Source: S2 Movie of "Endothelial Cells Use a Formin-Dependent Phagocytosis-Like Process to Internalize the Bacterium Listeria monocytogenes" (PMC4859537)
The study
The authors infect cultured primary human umbilical vein endothelial cells (HUVEC) with the bacterium Listeria monocytogenes and ask how these cells take it up and which host factors matter, using imaging, siRNA screening and inhibitors.

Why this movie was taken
It is part of the basic description of a bacterial strain, JAT983, carrying a point mutation (G486D) in the pore-forming toxin listeriolysin O (LLO), previously reported to be less haemolytic than the normal toxin. It is to be compared with a movie of bacteria with wild-type LLO. JAT983 carries a red fluorescent protein (mTagRFP) under the actA promoter, designed to be expressed only once a bacterium is in the host cell cytoplasm; this signal is shown superimposed in green. The grey image of the HUVEC appears to be phase contrast. Single panel, 70 frames, played at 100 times real time. No clock or scale bar is visible; frame interval, scale and time after infection are not stated for this movie.

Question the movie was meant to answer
How do bacteria carrying this LLO variant behave in an endothelial cell layer over time?

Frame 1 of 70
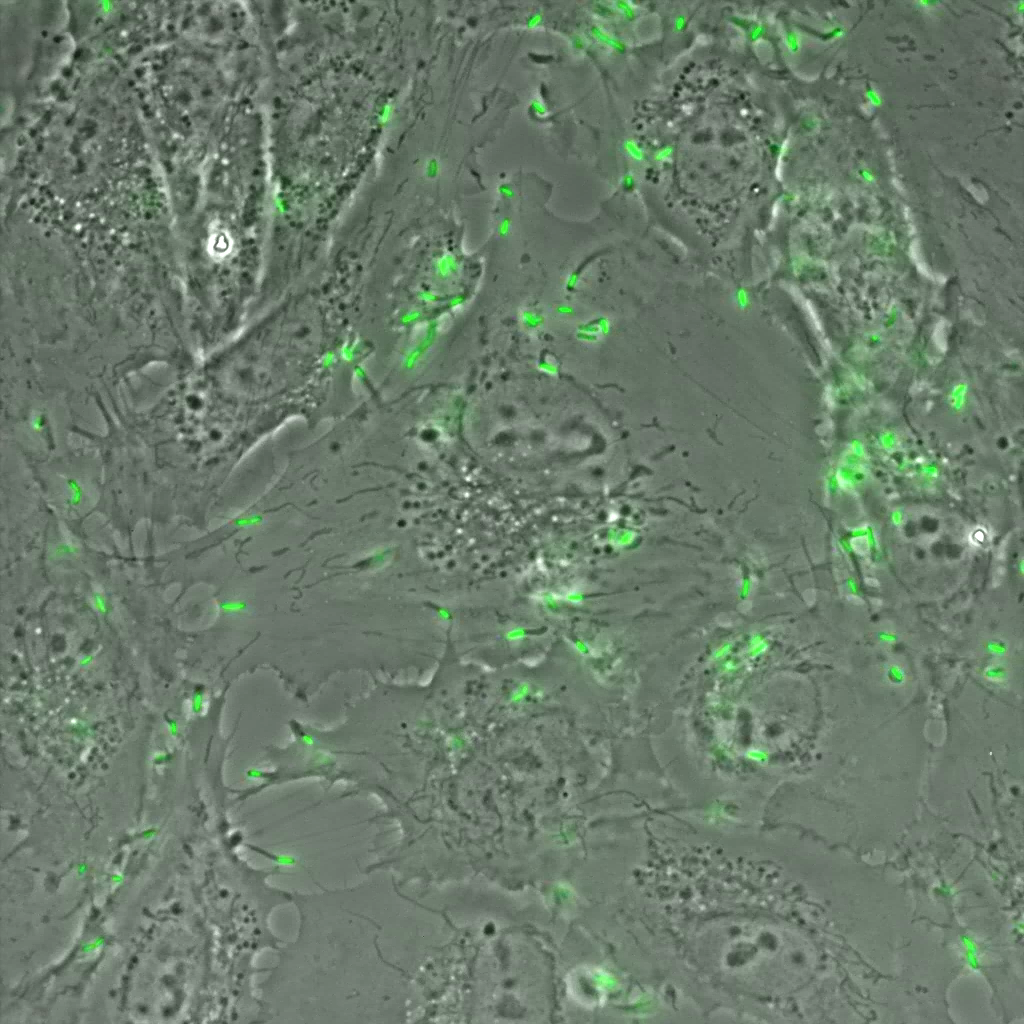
Human endothelial cells here host Listeria that have already switched on the actA promoter, so the weakened toxin has apparently not stopped many bacteria from reaching the cytosol. Normally, an engulfed bacterium secretes LLO, which perforates the vacuole. In the cytosol it then grows and displays ActA, which recruits the host Arp2/3 complex to build an actin tail that pushes it through the cell and into neighbours. The movie probes whether LLO G486D still supports this cycle, and how well the host cells tolerate it.

The HUVEC form a thin, overlapping layer. Most keep flat nuclei with distinct nucleoli, granules crowded around the nucleus and thread-like, probably mitochondrial, filaments. mTagRFP-positive rods lie singly, in pairs or in small groups across many cells, which fits an infection well past entry, with some replication or repeated uptake. Several rods trail a phase-dark streak, probably an actin comet tail, including a curved one above the central nucleus, though motility is untested in a single frame. One thicker, granular cell beside the open central lamella holds bright clumps and diffuse signal, perhaps bacteria out of focus or a stressed host. The reporter may persist after expression, so it records cytosolic access, not necessarily present location.

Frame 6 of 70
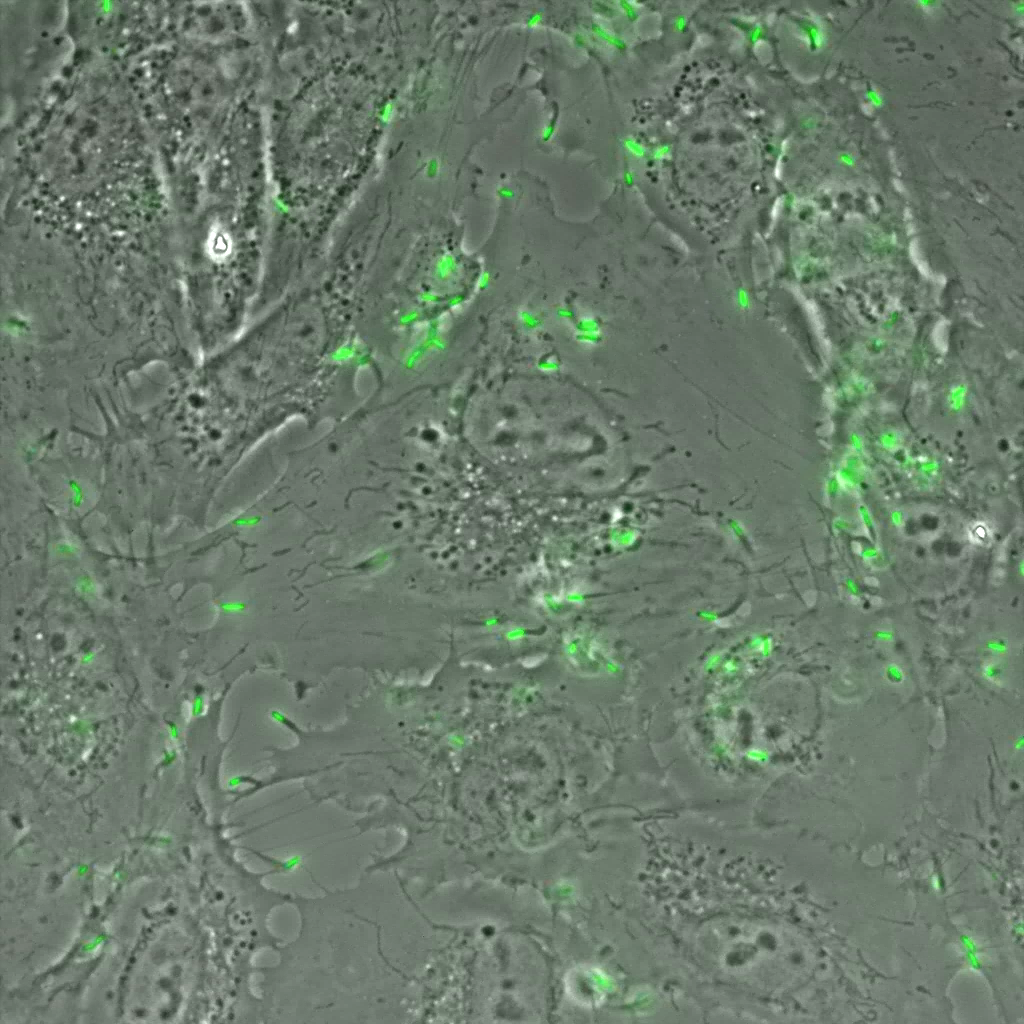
The LLO G486D bacteria are driving actin-based movement, which confirms that the streaks seen earlier are comet tails. Below and beside the central nucleus, one rod sweeps along an arc with its dark tail retracing the path. A second rod comes into focus near the start of that arc and moves the opposite way, with its own tail behind it. Growing filaments probably push from the ActA-covered rear while the older network stays put.

The rod above the nucleus runs into a small bacterial cluster. Its curved tail then shortens and disappears, as expected when actin disassembly, known to involve cofilin, continues without new assembly. Rods in the thin lamellae also travel, showing that motility is not confined to the perinuclear region.

Other reporter-positive rods barely move, so cytosolic access does not guarantee propulsion; they may have too little ActA or be physically trapped. Most host nuclei and granules stay unchanged, giving no sign of widespread acute toxicity. No completed spread into a neighbour is clear yet.

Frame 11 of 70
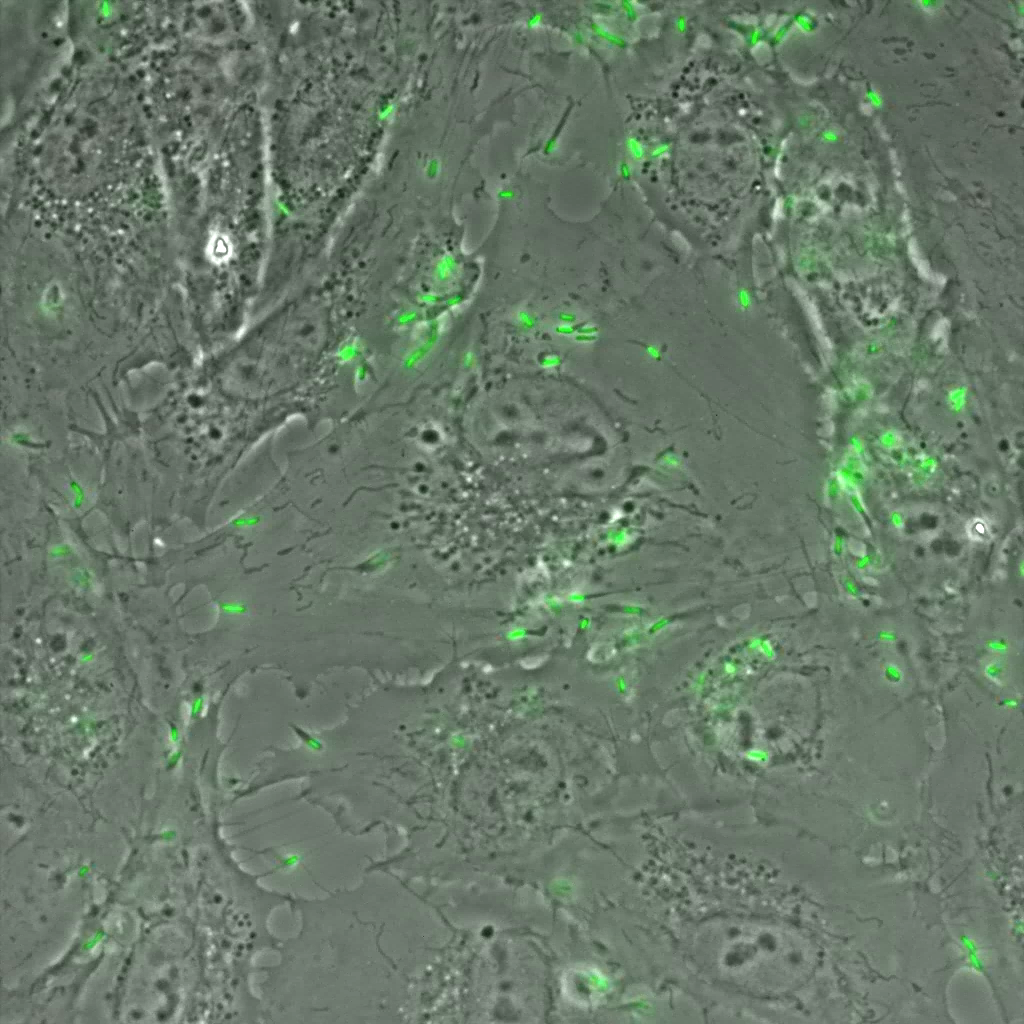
The LLO G486D bacteria keep tapping the host's actin supply, and collision with a cluster does not end motility for all its members. One rod pulls out of the group above the central nucleus and crosses open cytoplasm, building a fresh dark tail. It may be the rod that arrived earlier or a neighbour, possibly a daughter cell; the others stay grouped.

The rod beside this nucleus travels more than half a nuclear width back toward it and blurs at the nuclear edge, probably as it enters thicker cytoplasm. Below, two rods run in opposite directions through the same strip of cytoplasm, so each bacterium's own ActA-driven tail, not a shared host flow, sets its course.

In a thin lamella toward the lower left, another rod reverses: its tail first trails toward the lamella's interior, then lies on the opposite side. A tight turn, perhaps forced by a membrane barrier, is likely. No spread to a neighbour is clear, and most host nuclei look unchanged.

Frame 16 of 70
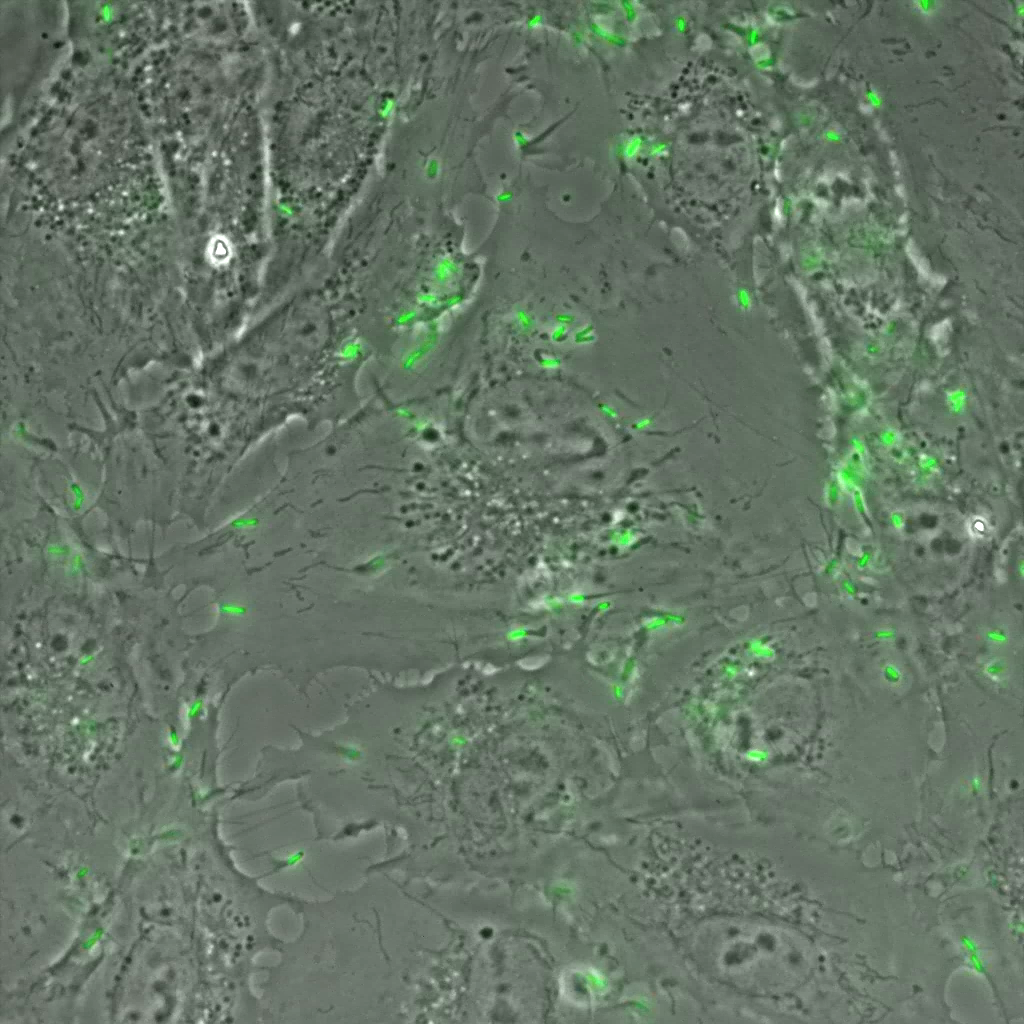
The actin-propelled LLO G486D bacteria are now being steered by host architecture. The rod that blurred beside the central nucleus comes back into focus and skirts the nuclear rim without visibly deforming it, so the nucleus probably acts as a stiff obstacle that deflects it. The rod that left the cluster crosses open cytoplasm, then curves back toward the same nucleus. With no obvious barrier there, uneven pushing by its own tail may explain the bend.

Two rods give the first candidates for spread. One, from the crowded border to the left of the central nucleus, blurs at the cell edge and emerges in the central cell's perinuclear region, trailing a tail. Another drops toward the cell below. Overlapping HUVEC could produce the same paths within one cytoplasm, and no double-membrane protrusion is resolved.

Many clustered rods stay put or only pivot, and host nuclei and granules remain intact, so active motility still coexists with tolerant hosts.

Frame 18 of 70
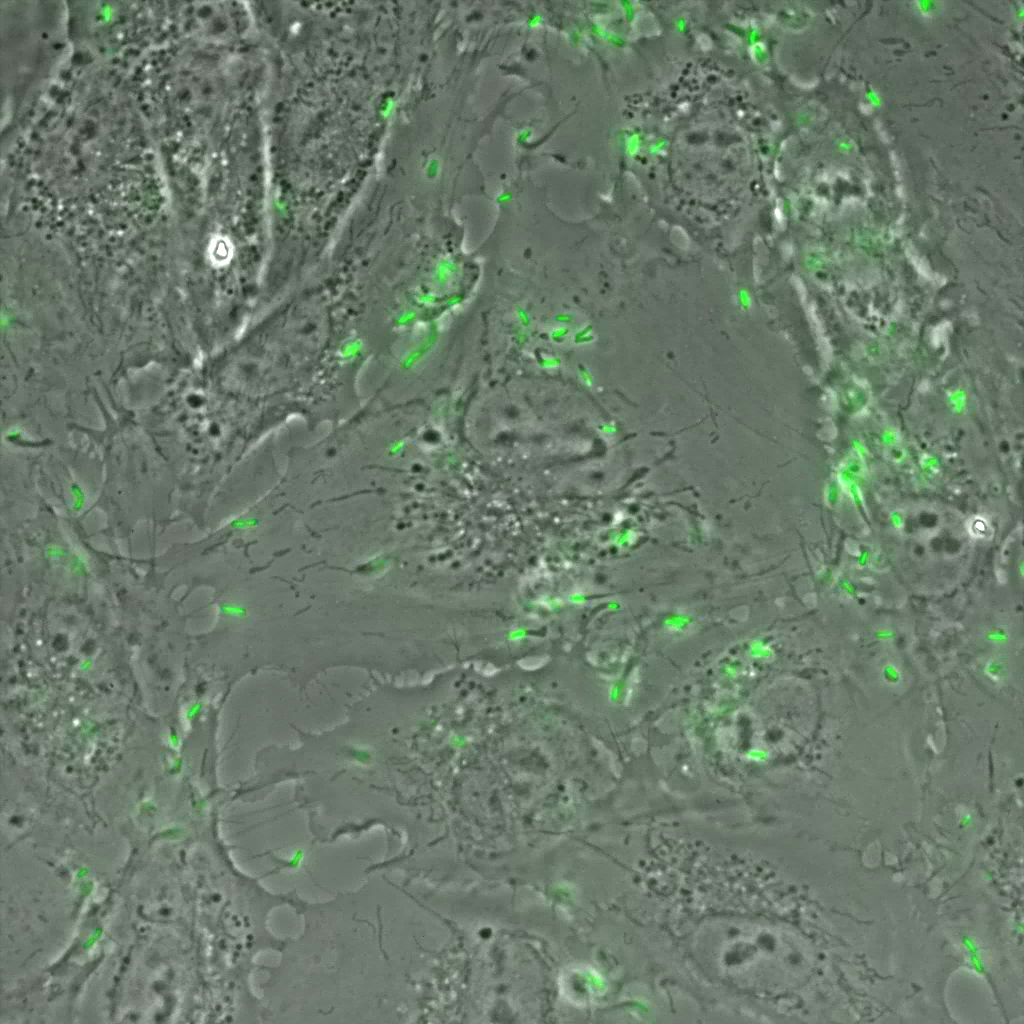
The host nucleus continues to channel LLO G486D bacteria. The rod on its rim advances steadily along the upper edge, back toward the cluster, while the cluster-derived rod covers about two body lengths and reaches the side of the nucleus. The outline does not visibly indent, supporting a stiff obstacle.

The spread candidate at the left of this nucleus turns sharply beside a dark vesicle and heads away. Such free manoeuvring fits bare cytosol better than a tight two-membrane vacuole, but does not show which cell it came from.

Below, two neighbouring rods draw together into one overlapping bundle, an encounter rather than evidence of division. In the upper lamella, another rod pivots almost in place as its straight tail becomes curved, probably because continued actin growth meets resistance. Host nuclei and granules still show no acute damage.

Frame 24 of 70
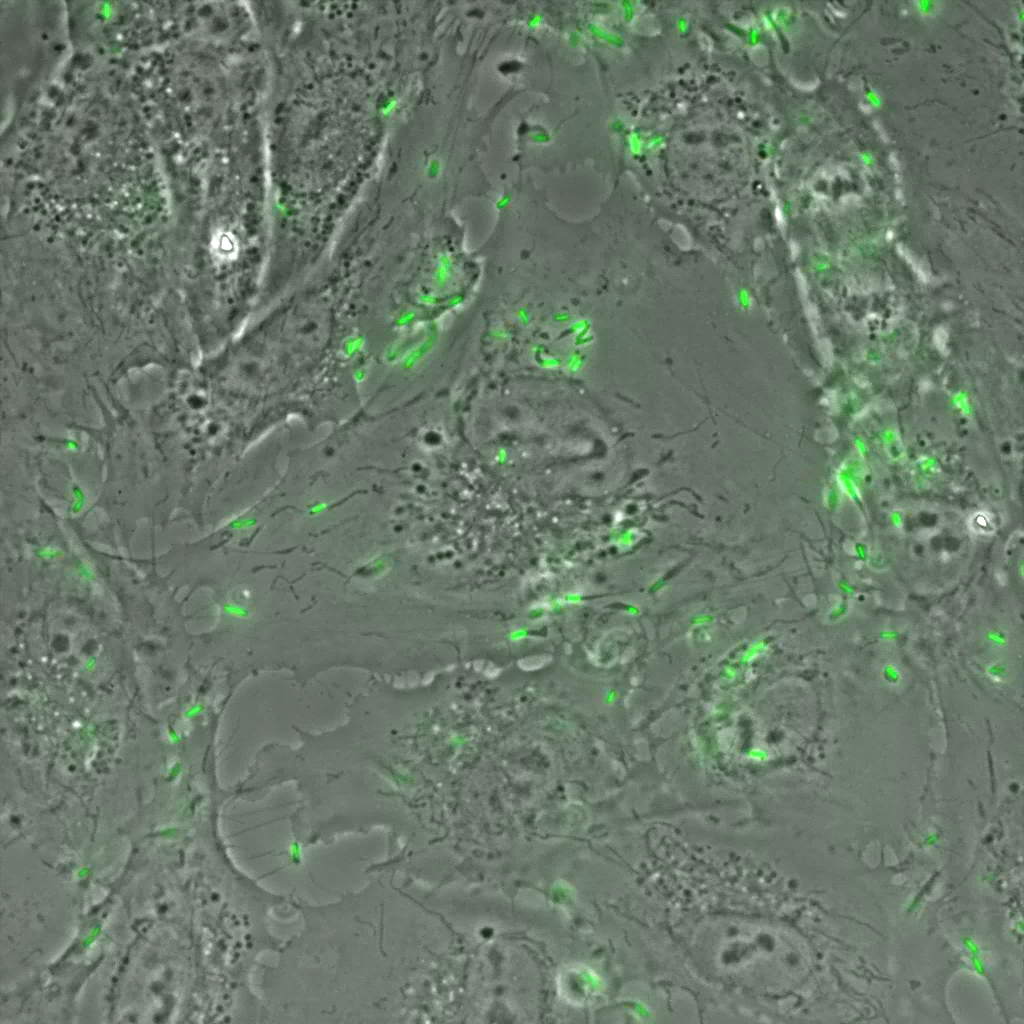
The host nucleus now proves passable at two places. The cluster-derived LLO G486D rod does not keep to the rim: it crosses the upper right part of the nuclear outline, staying sharp, leaves through the upper rim and joins the cluster, where the earlier rim-following rod has already arrived. A third rod sharpens beside the nucleus, arcs across its left margin and continues within its outline. Both probably squeeze through thin cytoplasm above or below the nucleus, so it can steer bacteria but is not an absolute barrier, which qualifies my earlier obstacle reading.

The former spread candidate travels smoothly into the lamella, covering about one body length per frame. Below and to the right of the nucleus, another rod comes into focus trailing a long tail, consistent with sustained actin assembly at its rear. In the upper lamella, the pivoting rod's long tail has shrunk to a short curl, so disassembly is probably outpacing new growth there.

The cluster is gaining members by arrival, so crowding alone cannot be read as replication. Host nuclei stay intact, and spread remains unproven.

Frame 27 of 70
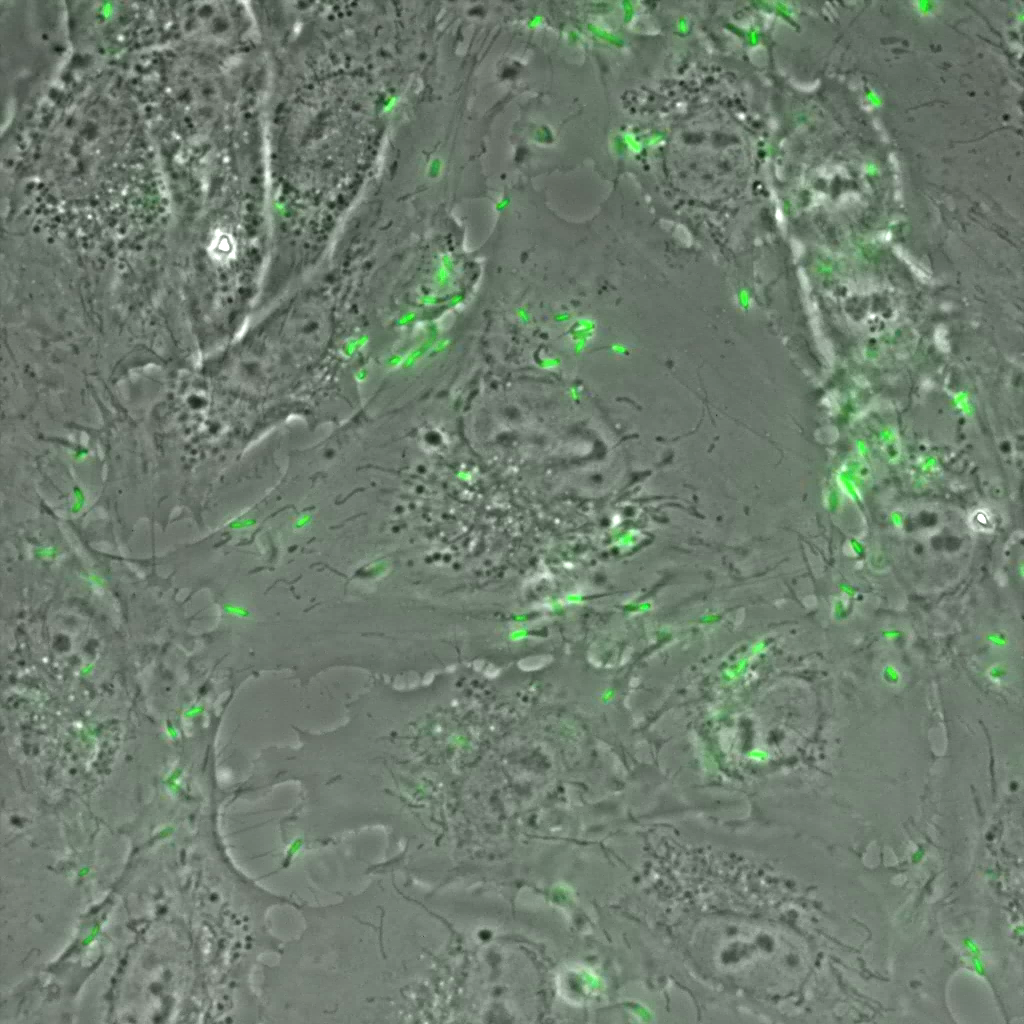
The cluster above the central nucleus acts as a staging point that motile LLO G486D rods leave as well as join. One exits to the right into open cytoplasm, and another sharpens over the upper nuclear margin, having apparently dropped from the cluster. The rod that entered the nuclear outline leaves its lower edge within one frame and bends among the perinuclear granules, still covering roughly a body length per frame, so the crowded organelles do not noticeably hold it back. That passage supports movement over or under the nucleus, not entry into it.

A new spread candidate runs the other way: a rod left of the cluster travels to the crowded border and joins the bacteria there. Cell overlap could still explain this. In the left lamella, the former spread candidate slows sharply as its long tail fades, consistent with reduced actin assembly.

I earlier suggested the thick, granular cell at upper right might be stressed, but it is probably dividing: two opposed dark bars, which have moved apart by nearly a third since the start, resemble separating chromosome sets, and its right margin appears to indent between them. If so, infection has not blocked anaphase there.

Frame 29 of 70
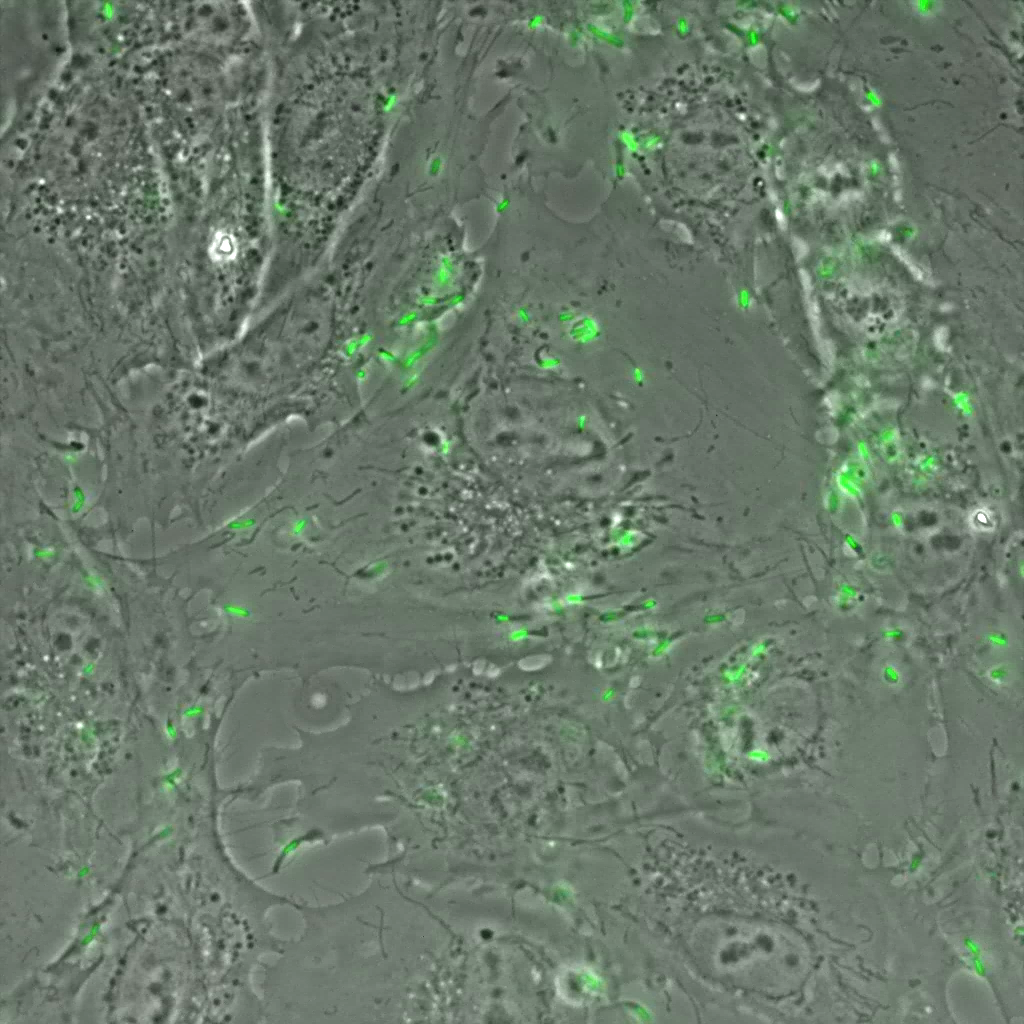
The motile LLO G486D rods keep changing direction without the host cell layer rearranging around them. The rod among the perinuclear granules has turned without stopping and now moves back up beside the central nucleus to a dark vesicle. It has come almost exactly back to where it stood about ten frames ago, so it has closed a full circle at near-constant speed.

The rod that left the cluster curves downward through open cytoplasm, leaving a thin tail along its bent path. Uneven actin pushing across its rear is a probable cause of both curves, since no barrier is visible. Another rod moves further inside the nuclear outline while staying sharp, again fitting passage over or under the nucleus.

The remaining cluster draws into a compact round group, probably packed by pushing and shared actin. A common vacuole is possible, but no enclosing membrane is resolved.

In the probably dividing cell, the dark bars change little over these two frames, but their earlier separation makes two neighbouring interphase nuclei unlikely.

